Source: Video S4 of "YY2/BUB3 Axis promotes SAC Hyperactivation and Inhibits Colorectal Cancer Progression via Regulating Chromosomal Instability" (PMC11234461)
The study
The authors raise or remove YY2, a zinc-finger transcription factor, in HCT116 cells, a near-diploid human colorectal cancer line, and test whether this affects cell division, the spindle assembly checkpoint, chromosomal stability and cell survival.

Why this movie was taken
It shows living HCT116 YY2-knockout cells (CRISPR/Cas9 deletion of 56 bp in the YY2 coding sequence); a separate movie shows wild-type cells for comparison. No drug treatment is stated for this movie. Nuclei were stained with Hoechst 33342, a DNA dye, 30 min before imaging; the signal is shown in green, presumably a display colour, as no other fluorescent label is described. Single panel, inverted fluorescence microscope, 37 °C, 5% CO2, one image every 5 min. The printed clock appears to be hours:minutes, running from 00:05 to 01:40 in the usable frames; playback is one frame per 200 ms. No scale bar is visible in the frames supplied.

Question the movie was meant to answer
How do cells without YY2 go through mitosis, and how long does it take?

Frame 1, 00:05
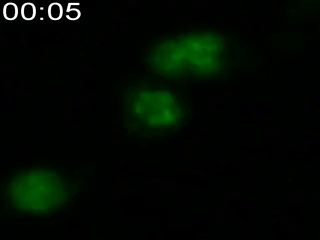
These are HCT116 colorectal cancer cells lacking YY2, and the Hoechst-stained DNA lets us follow their chromosomes through division. Normally, chromosomes condense, the nuclear envelope breaks down, and spindle microtubules capture kinetochores and align the chromosomes at the cell equator. Unattached kinetochores feed the spindle assembly checkpoint, in which Mad2 and BubR1 restrain Cdc20 and so the APC/C. Once all are attached, APC/C destroys securin and cyclin B, separase cuts cohesin, and sister chromatids part. YY2 is a transcription factor, so its loss would probably act through the levels of mitotic or checkpoint proteins: a weak checkpoint should shorten mitosis and risk missegregation, whereas poor attachment under a working checkpoint should prolong it.

The central cell is probably entering mitosis, in late prophase or early prometaphase: its chromatin is compact, angular and clumped, with denser patches at the edge and a dimmer middle. Hoechst shows neither envelope nor spindle, so the exact stage, and how long ago the cell entered it, are unknown. The isolated neighbour has smooth, rounded, evenly stained chromatin, consistent with interphase. The other neighbours are two touching or overlapping nuclei, or one lobed nucleus; their texture is uneven but blurred, so condensation there is uncertain.

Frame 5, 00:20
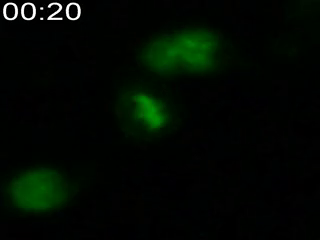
The central cell is gathering its chromosomes onto the spindle equator, which confirms that it had entered mitosis. At 00:10 its chromatin was still a broad, clumped mass. By 00:15 it had drawn into a brighter, thick oblique bar about a quarter narrower, and by 00:20 it narrows only slightly more, without brightening further, into what is probably a metaphase plate seen nearly edge-on. Most of the collapse thus took 5 min, which implies that the envelope has broken down and a working spindle is pulling and pushing chromosomes, probably through kinetochore microtubules and motors such as CENP-E and chromokinesins. So losing YY2 has not blocked spindle assembly or congression here.

The band is ragged, with a bulge on one flank and a bent end, so some chromosomes may not yet be aligned, though a tilted plate would look similar. Hoechst cannot show whether kinetochores are attached or the checkpoint is satisfied; the sisters have not visibly separated. The neighbours' chromatin is essentially unchanged, which makes prophase in the touching pair less likely.

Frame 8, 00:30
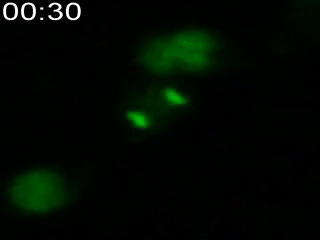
The cell has entered anaphase and pulled its sister chromatids into two sets. By 00:25 the plate had opened into a broad oval, dense along opposite sides with DNA still between them, probably sisters just parting. A tilted plate could look similar, but in this study's control-cell movie two arcs of this kind also come 5 min before two separate bars. By 00:30 two compact, parallel bars lie nearly an interphase nucleus's width apart. Separation implies that APC/C-Cdc20 became active and separase cut cohesin; shortening kinetochore fibres and spindle elongation probably both drive the sets apart.

The two sets look equal in size. A faint haze fills the space between them, too broad and even for a chromatin bridge and probably the elongating cell's cytoplasm, though thin strands or a single misplaced chromosome could escape this resolution. Anaphase began within about 10 min of the ragged plate, and 15–25 min after the first frame. That argues against a prolonged arrest here. The wild-type cell in the companion movie starts from similarly clumped chromatin and still holds a plate at this clock time, so the knockout cell is earlier, as a weak checkpoint would predict; prompt attachment or cell-to-cell variation could do the same, and mitotic entry was not captured.

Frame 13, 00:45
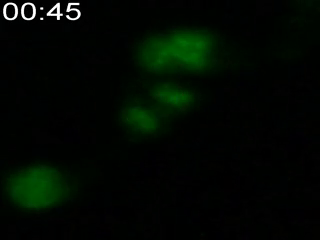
The cell is leaving mitosis: its two chromosome sets are in telophase and loosening into daughter nuclei. The compact bars are already thicker and dimmer by 00:35, mottled by 00:40 and broad, soft-edged ovals by 00:45, covering nearly three times their 00:30 area. The neighbours keep most of their brightness, so bleaching cannot explain the dimming; the same DNA is probably spreading through a larger volume, though some focus drift as the daughters move or flatten could add to it. Underneath, cyclin B loss has probably switched off Cdk1, letting PP1 and PP2A phosphatases reverse mitotic phosphorylation, condensin activity fall and envelopes re-form, after which nuclear import swells the nuclei.

The sets move no farther apart after 00:35 and lie slightly closer by 00:45, so spindle-driven separation was essentially complete by 00:30–00:35. Cytokinesis is probably under way: between 00:30 and 00:35 the faint cytoplasmic haze between the sets narrows by about a third, mainly from one side, as expected of an ingrowing furrow. With no membrane label this remains an inference, and a midbody cannot be seen. No obvious bridge or micronucleus appears, though small ones could be missed. Mitotic exit therefore proceeds promptly without YY2 in this cell, roughly 15–20 min from anaphase onset to visibly decondensing nuclei.

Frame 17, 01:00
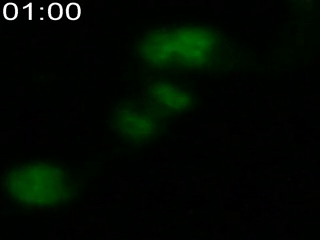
The two daughters are continuing from telophase towards early G1, but much more slowly than before. Their chromatin loses the bright patches still present at 00:45 and becomes dimmer and more even, while both nuclei broaden, the one nearer the touching pair by about a third and the other by about a quarter. The neighbours hold most of their brightness, so this is probably further decondensation, with import through newly assembled nuclear pores swelling the nuclei, though some defocus could contribute. Both nuclei remain well below the neighbours' size, as expected soon after division, when each holds one chromosome set and has not yet fully expanded or flattened.

The nuclei shift slightly farther apart and one tilts, probably as the daughter cells begin to relax and respread. From 00:50 a very faint cytoplasmic process also spans from the isolated neighbour to the nearer daughter cell, which suggests contact during respreading, though its owner is unclear. The separation fits cytokinesis nearing completion, but abscission cannot be judged from DNA. The faint haze between the daughters is no brighter than blur, and no distinct bridge or micronucleus appears, so this YY2-knockout division shows no gross segregation error; gain or loss of a single chromosome would not be detectable.

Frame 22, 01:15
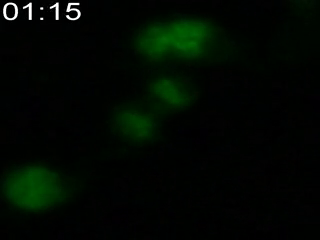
The daughters are settling into early G1, and the fast part of mitotic exit is over. About 50 min after anaphase onset, their chromatin changes little in brightness. The daughter farther from the touching pair loses its faint streaks and becomes smoother and slightly rounder, probably as the last chromosome-scale compaction relaxes inside a re-formed envelope. Its sister turns slightly and becomes less bar-like, with a dim margin on one side that may be part of the nucleus tilted out of focus. Neither nucleus clearly enlarges; in other cells, growth by nuclear import continues for hours into G1.

The daughter nuclei edge slightly farther apart, and the faint haze between them narrows and dims, partly because their blur overlaps less. They do not drift together, which fits completed cytokinesis but cannot exclude a binucleate cell. The touching pair moves slightly away as a unit, and the isolated nucleus shifts and rounds, probably from ordinary cell movement. No micronucleus or bridge has appeared, so this YY2-knockout division still shows no gross segregation error.

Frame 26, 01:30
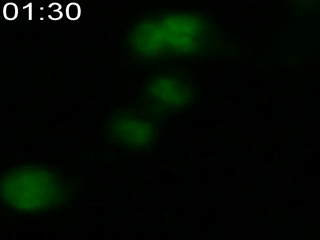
The daughters remain in early G1, with chromatin changing only slowly about 65 min after anaphase onset. The daughter nearer the touching pair loses more of its bar shape and becomes a slightly broader, softer oval, which probably reflects continued relaxation and nuclear swelling, though tilt or defocus could contribute. Both daughters remain smaller and dimmer than the neighbouring nuclei, with no sign of recondensation.

The main event is movement: the distance between the daughter nuclei grows by about an eighth over this interval. The largest step falls between 01:20 and 01:25, when both nuclei shift in opposite directions, and they stay apart at 01:30. This continues the slow parting of the previous half hour and probably reflects daughter cells readhering and spreading, since anaphase spindle forces should be long gone. It favours completed cytokinesis, but without a membrane marker abscission remains unproven.

The touching pair again moves as a unit, its uneven texture stable, further weakening prophase as an explanation. Still no distinct bridge or micronucleus appears, so this one YY2-knockout division looks grossly normal; it cannot establish how often such cells missegregate.

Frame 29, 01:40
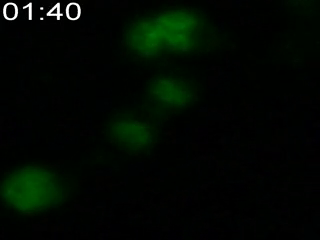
The daughters remain in early G1 and barely change, now about 75 min after anaphase onset. Their chromatin stays diffuse, and neither nucleus clearly grows, recondenses or moves back toward its sister; if anything they edge a little farther apart. This fits stable mitotic exit, with Cdk1 activity probably low and the envelopes closed; further growth by nuclear import would be too slow to see in 10 min.

The touching pair shows a slightly deeper notch, probably from a small rotation or focus change, because its texture and brightness otherwise persist; nothing suggests mitotic entry.

Overall, this YY2-knockout cell went from already condensed chromosomes to anaphase in roughly 15–25 min, then to loosening nuclei within about 20 min more, without a visible bridge or micronucleus. Loss of YY2 therefore did not prevent alignment, separation or exit here. In the companion wild-type movie, a cell at a similar starting stage forms its plate by 00:15, holds it to 00:45 and has parted its sisters only by 00:50, then loosens its nuclei at a similar pace. The difference lies in the time before anaphase, which fits a weaker checkpoint but does not prove it: the start of mitosis was not captured, kinetochores are unseen, and one cell of each kind cannot exclude ordinary variation.

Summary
Dividing cells condense their chromosomes and align them on a spindle. The spindle assembly checkpoint restrains APC/C-Cdc20 until kinetochores are attached; separase then frees the sister chromatids. Hoechst shows the DNA and only a faint cytoplasmic haze, so the molecular steps are inferred.

At 00:05 one YY2-knockout cell already had clumped chromatin, probably late prophase or early prometaphase. Its chromosomes gathered into a thick bar by 00:15 and a ragged plate by 00:20. The sisters were probably parting at 00:25 and formed two clear, equal sets at 00:30. The haze between the sets narrowed by 00:35, probably as a furrow grew in. From 00:35 to 00:45 the sets broadened and dimmed while neighbouring nuclei kept most of their brightness, consistent with decondensation in telophase as Cdk1 activity falls and envelopes re-form.

From 01:00 to 01:40 the daughters became smooth, early-G1-like nuclei and changed slowly. The distance between them grew gradually by more than a third between 00:45 and 01:40, with the largest late step at 01:20–01:25, probably as the daughter cells respread. No neighbour entered mitosis, and no distinct bridge or micronucleus appeared.

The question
Largely answered for this cell. It aligned its chromosomes (00:10–00:20), separated them (00:25–00:30) and left mitosis (00:35–00:45) without a gross segregation error. From condensed chromatin to loosening nuclei took about 40 min or less within the movie; total mitotic duration is unknown because entry was missed and abscission cannot be seen.

The companion wild-type cell, also clumped at 00:05–00:10, held a plate from 00:15 to 00:45 and had parted its sisters by 00:50. A control cell in another movie of the study held a plate-like band from 00:10 to 00:40 and was parting at 00:45. The knockout cell therefore kept a bar or plate for about 10 min rather than about 30, while its telophase ran at a similar pace to wild type. Earlier anaphase fits a weakened checkpoint, but quicker attachment or cell-to-cell variation is not excluded with one cell each.

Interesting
First, anaphase followed within 5–10 min of a ragged plate. Some chromosomes may have been unaligned when APC/C became active, but plate tilt could explain the raggedness; confidence is low. Imaging H2B and a kinetochore marker every 30–60 s, with a nocodazole arrest test, would separate early anaphase from efficient alignment.

Second, the study's other single-cell movies point the same way. A YY2-overexpressing cell holds its plate for over an hour, and a knockout cell overexpressing BUB3 parts its sisters only at 00:50. BUB3 belongs to the complex that inhibits APC/C-Cdc20 (PMC5949338), so too little BUB3 is a reasonable guess for the early anaphase; confidence is moderate. Many timed divisions per genotype, with BUB3 levels measured, would test it.

Third, the touching neighbours kept a notched outline and moved as a unit throughout. They could be one lobed nucleus, a binucleate cell from earlier failed cytokinesis, or two adherent cells. A membrane marker, confocal stacks and DNA-content measurement, with counts in both genotypes, would tell.

The daughters' small, dim nuclei are probably ordinary: 50 min after anaphase the one wild-type daughter that could be measured alone covers a similar area, if both movies share a scale.

